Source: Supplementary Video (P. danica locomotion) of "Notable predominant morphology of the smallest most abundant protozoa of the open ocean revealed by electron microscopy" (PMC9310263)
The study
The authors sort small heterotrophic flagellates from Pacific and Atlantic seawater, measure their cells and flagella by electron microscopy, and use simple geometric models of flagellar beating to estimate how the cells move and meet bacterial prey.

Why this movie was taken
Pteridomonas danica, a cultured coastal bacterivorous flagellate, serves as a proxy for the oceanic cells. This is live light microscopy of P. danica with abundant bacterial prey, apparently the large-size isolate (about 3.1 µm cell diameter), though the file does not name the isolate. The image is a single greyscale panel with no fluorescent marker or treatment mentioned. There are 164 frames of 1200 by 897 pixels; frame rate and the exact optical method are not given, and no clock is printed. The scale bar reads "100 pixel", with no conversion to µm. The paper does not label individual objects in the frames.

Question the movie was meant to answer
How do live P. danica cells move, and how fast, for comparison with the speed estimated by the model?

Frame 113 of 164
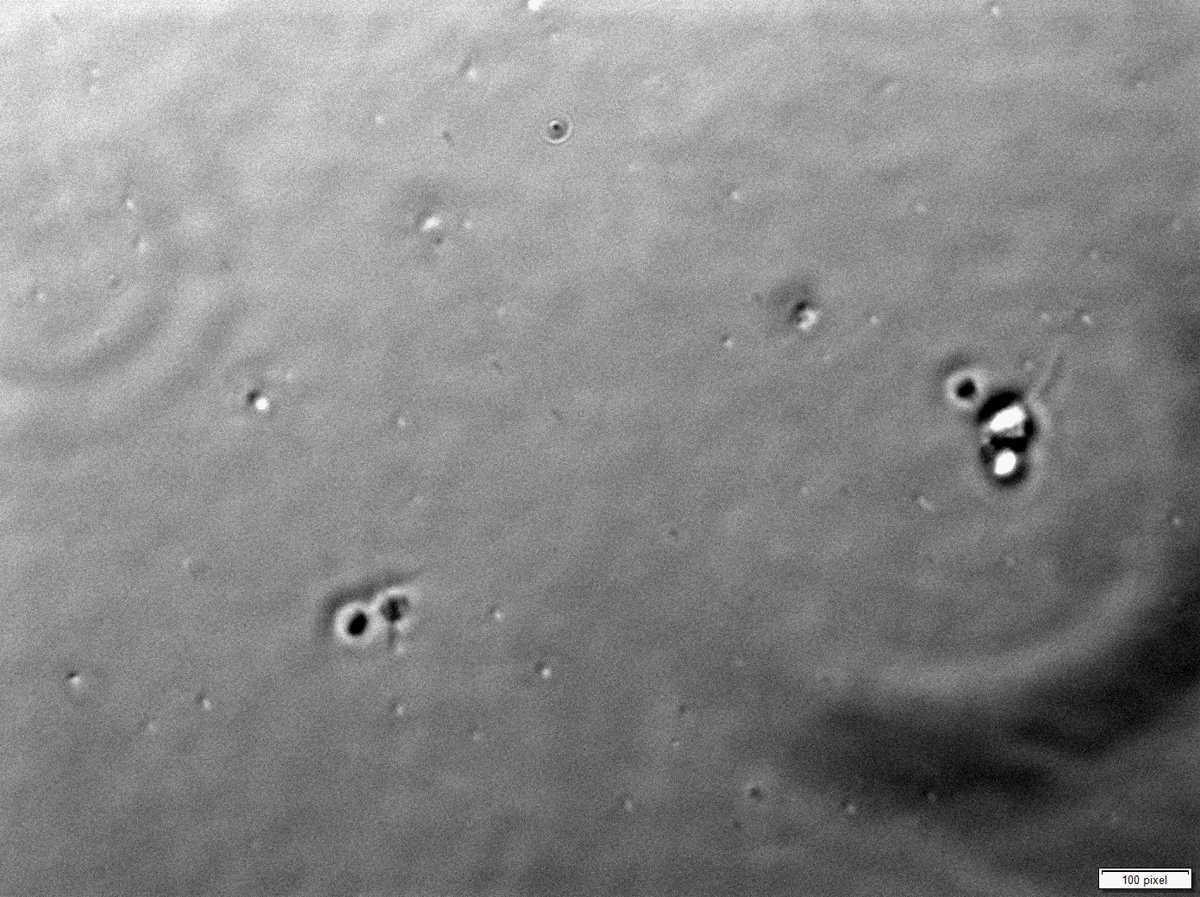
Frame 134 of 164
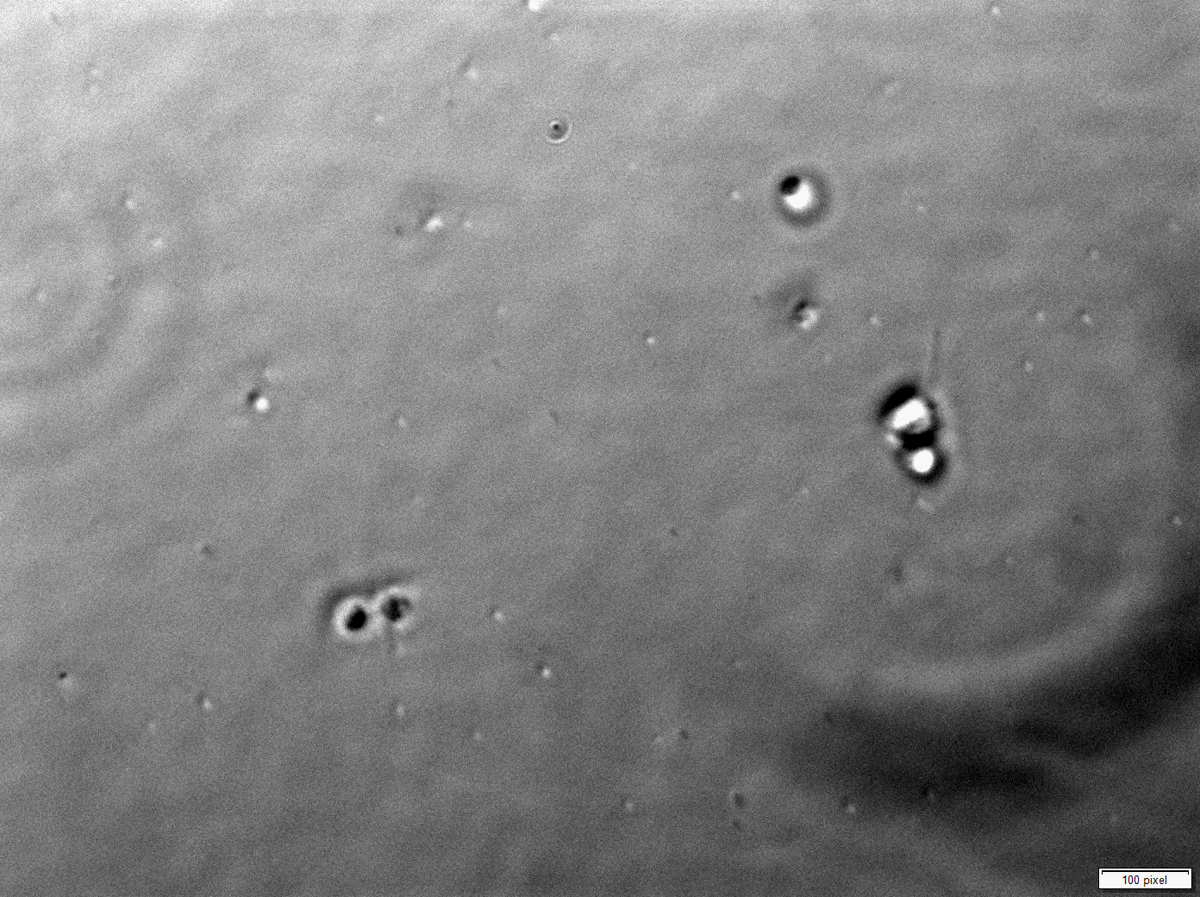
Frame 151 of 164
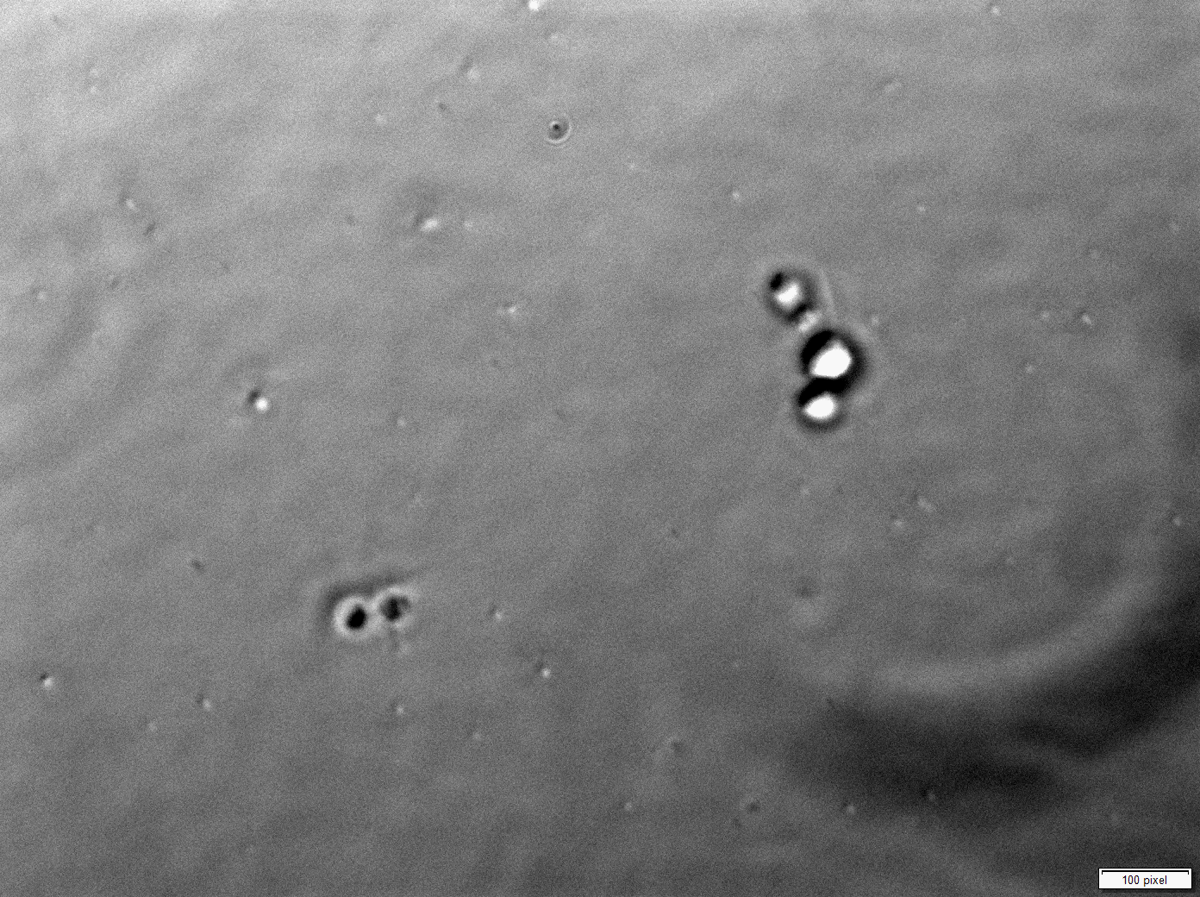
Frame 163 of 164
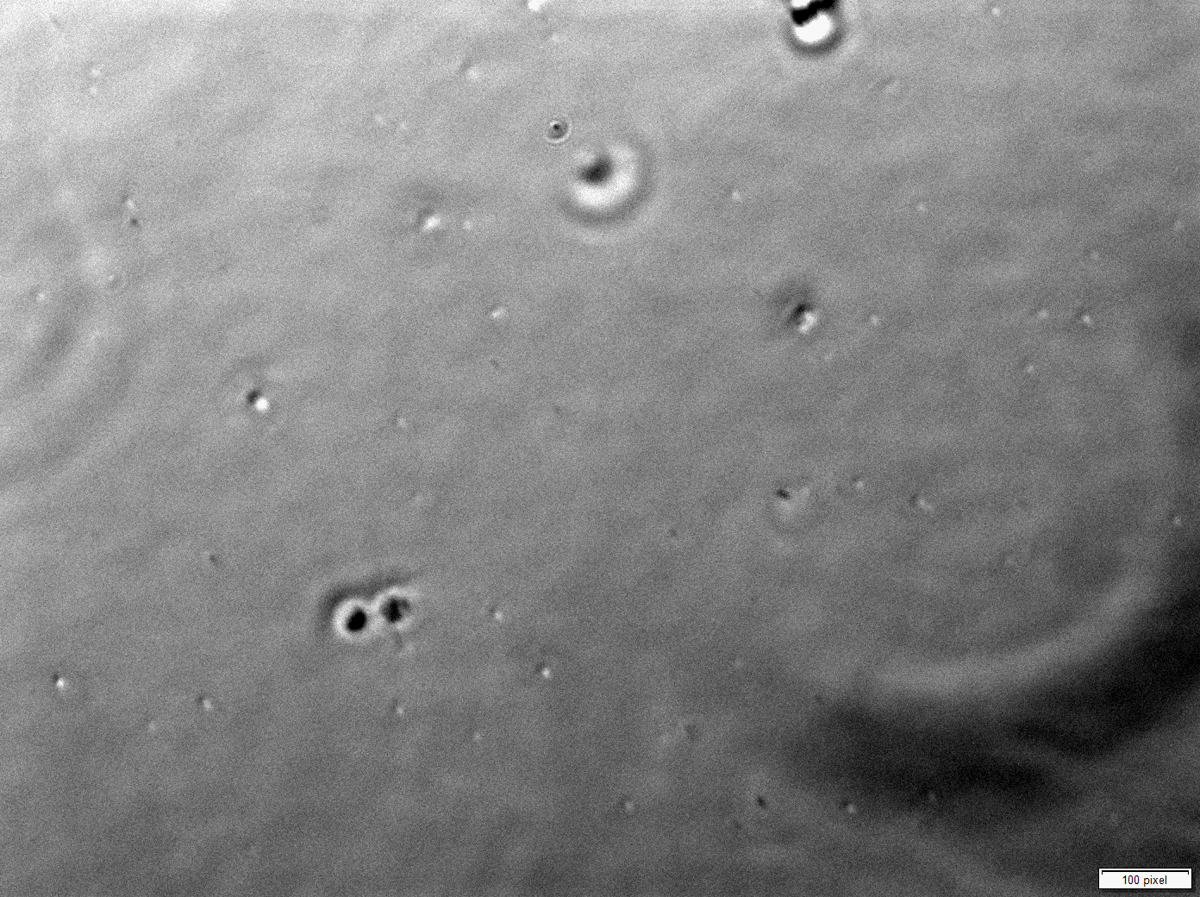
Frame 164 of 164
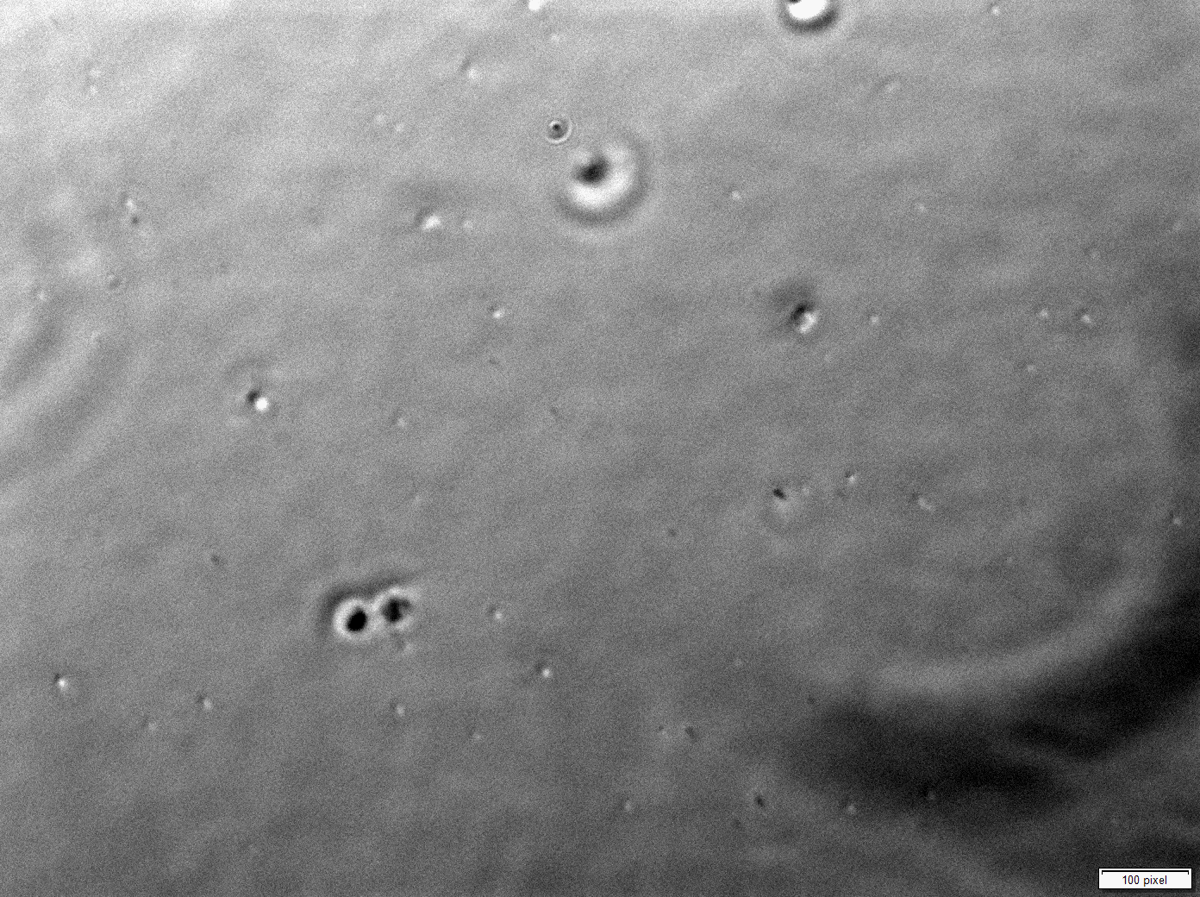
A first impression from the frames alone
The loose body enters along the front and leaves sideways, as in a puller's feeding vortex. Seen: the passenger approaches from ahead with increasing speed, reaches the region beside the thread at 151, then leaves roughly sideways and slows with distance. Its earlier release at 117-122 also took it outward from the front-side region at first rapidly, then more slowly. Established: puller-type swimmers draw fluid in along the axis and expel it at the sides, and nearby surfaces can close this into recirculating eddies. Inference: one vortex could explain release, return and second departure without a tether or motility. If so, the current can offer the same particle more than once, which bears on how encounter rate is counted in a simple model.

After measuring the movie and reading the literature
Same particle meets a hunting flagellate again
In one movie, one loose body beside one feeding flagellate is released, drifts off, returns along the front of the cell and leaves sideways again; this path is clearly seen, but the idea that the cell's 'puller' water current causes it failed or was not settled by the tests that could be run.

The path is real, in one body beside one cell in the paper's only movie. The body is picked up around frames 83-85, sits at the flank for about 30 frames, and is released at 117-118. It starts at about 47 px per frame and slows. It reverses at 141-143, comes back along the front with a late surge to about 50 px per frame, turns sharply at 151 beside the thread and leaves forward and sideways at about 34 px per frame. A stuck speck stays within 0.6 px, so the stage did not cause this. The focus of the body changes, so the loop also runs in depth.

The cause is not established. The tests the vortex claim needs are inert beads, a measured flow, depth and more cells; none can be run here. Those that can be run do not support it firmly. Shifting the thread-direction record in time fits the body's motion as well or better in 31 of 40 cases by R2, though only 2 of 40 by direction; wrong force directions do as well in 4 of 35 by R2 and 9 of 35 by direction. During 132-140 the body moves outward where a simple puller should draw it in, in 9 of 9 steps; other choices of origin and angle rescue at most three. The exits are several times faster than I estimate for the swimmer's flow. Bacteria do not reveal the flow.

Some evidence does favour flow. The first release obeys the puller sign rule in 15 of 15 steps, the return in 9 of 10, the second exit in 8 of 12, although steps in one path are not independent. The body mostly rested while the cell was distant, and moved fast only near it; but a 12 px drift at 65-70, during refocusing, blurs this. I give about 50% to water movement in general, about 12% to one closed vortex, and leave active handling and a motile body open. A tether is disfavoured, since the departing cell does not tow the body.

The source paper uses the movie for speed only. I viewed Figs 6 and 7 and read the supplement's text; its figure images could not be opened. A 2025 review already describes closed eddies that process the same water repeatedly, and says reorientation breaks them. What is left is a single example, useful as a prompt for a bead experiment, not as evidence about encounter rates in P. danica.

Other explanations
Active handling (about 23%): held by feeding processes or an unseen flagellum, then released or pushed. For: about 30 frames parked, abrupt 47 px/frame start, exits faster than the estimated flow. Against: at the second exit the body is about 45 px from the thread with no visible contact; processes are not resolved.

Small motile body (about 18%): For: outward movement at 132-140 against the expected flow; speeds near the swimmer's own; 12 px offset drift at 65-70. Against: it stayed near its neighbour for 52-64 and moved fast only near the cell; no flagellum seen on it.

Elastic tether (about 5%): For: separation reaches about 265 px in both excursions. Against: at 158-163 the body slows while the cell leaves, so it is not towed; no tether seen.

Stage drift or focus artefact (about 4%): Against: fixed specks stay still; 48 tracers at 131-140 had median velocity (-0.9, -0.1) px/frame. Defocus shifts add a few px of noise, and matter most for the slow leg.

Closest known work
PMC12423646 (opened) is nearest: a review stating that attached flagellates act as a point force above a no-slip wall, that a current aimed at the surface can in principle form a closed eddy and process the same water repeatedly, and that slight ambient motion or reorientation prevents this. Same: the proposed mechanism and repeated offering. Left as new: only one followed path of one body around one P. danica cell, with cause untested.

PMC5215566 (opened): flows around free-swimming biflagellate haptophytes; puller arrangements favour feeding. Differs: other organisms; no returning particle in passages read.

PMC7826366: not available. PMC12854670: search result only.

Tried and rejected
Unbounded single pull force: cosine -0.25. Unbounded two-force swimmer: R2 up to 0.26, cosine up to 0.40. Two-force swimmer over a wall: best, but fails at 132-140. Matched-search nulls: 31 of 40 time shifts and 4 of 35 rotations reach its R2; 2 of 40 and 9 of 35 reach its cosine. An earlier random-rotation null with a smaller search gave a 95% cosine of 0.53 against 0.52 observed. Bacteria as tracers: 7 axial tracks at 85-180 px averaged -0.17 px/frame radially (sd 0.88); 4 side tracks averaged -0.31 (sd 8.0); no positive control, so uninformative rather than evidence of no flow.

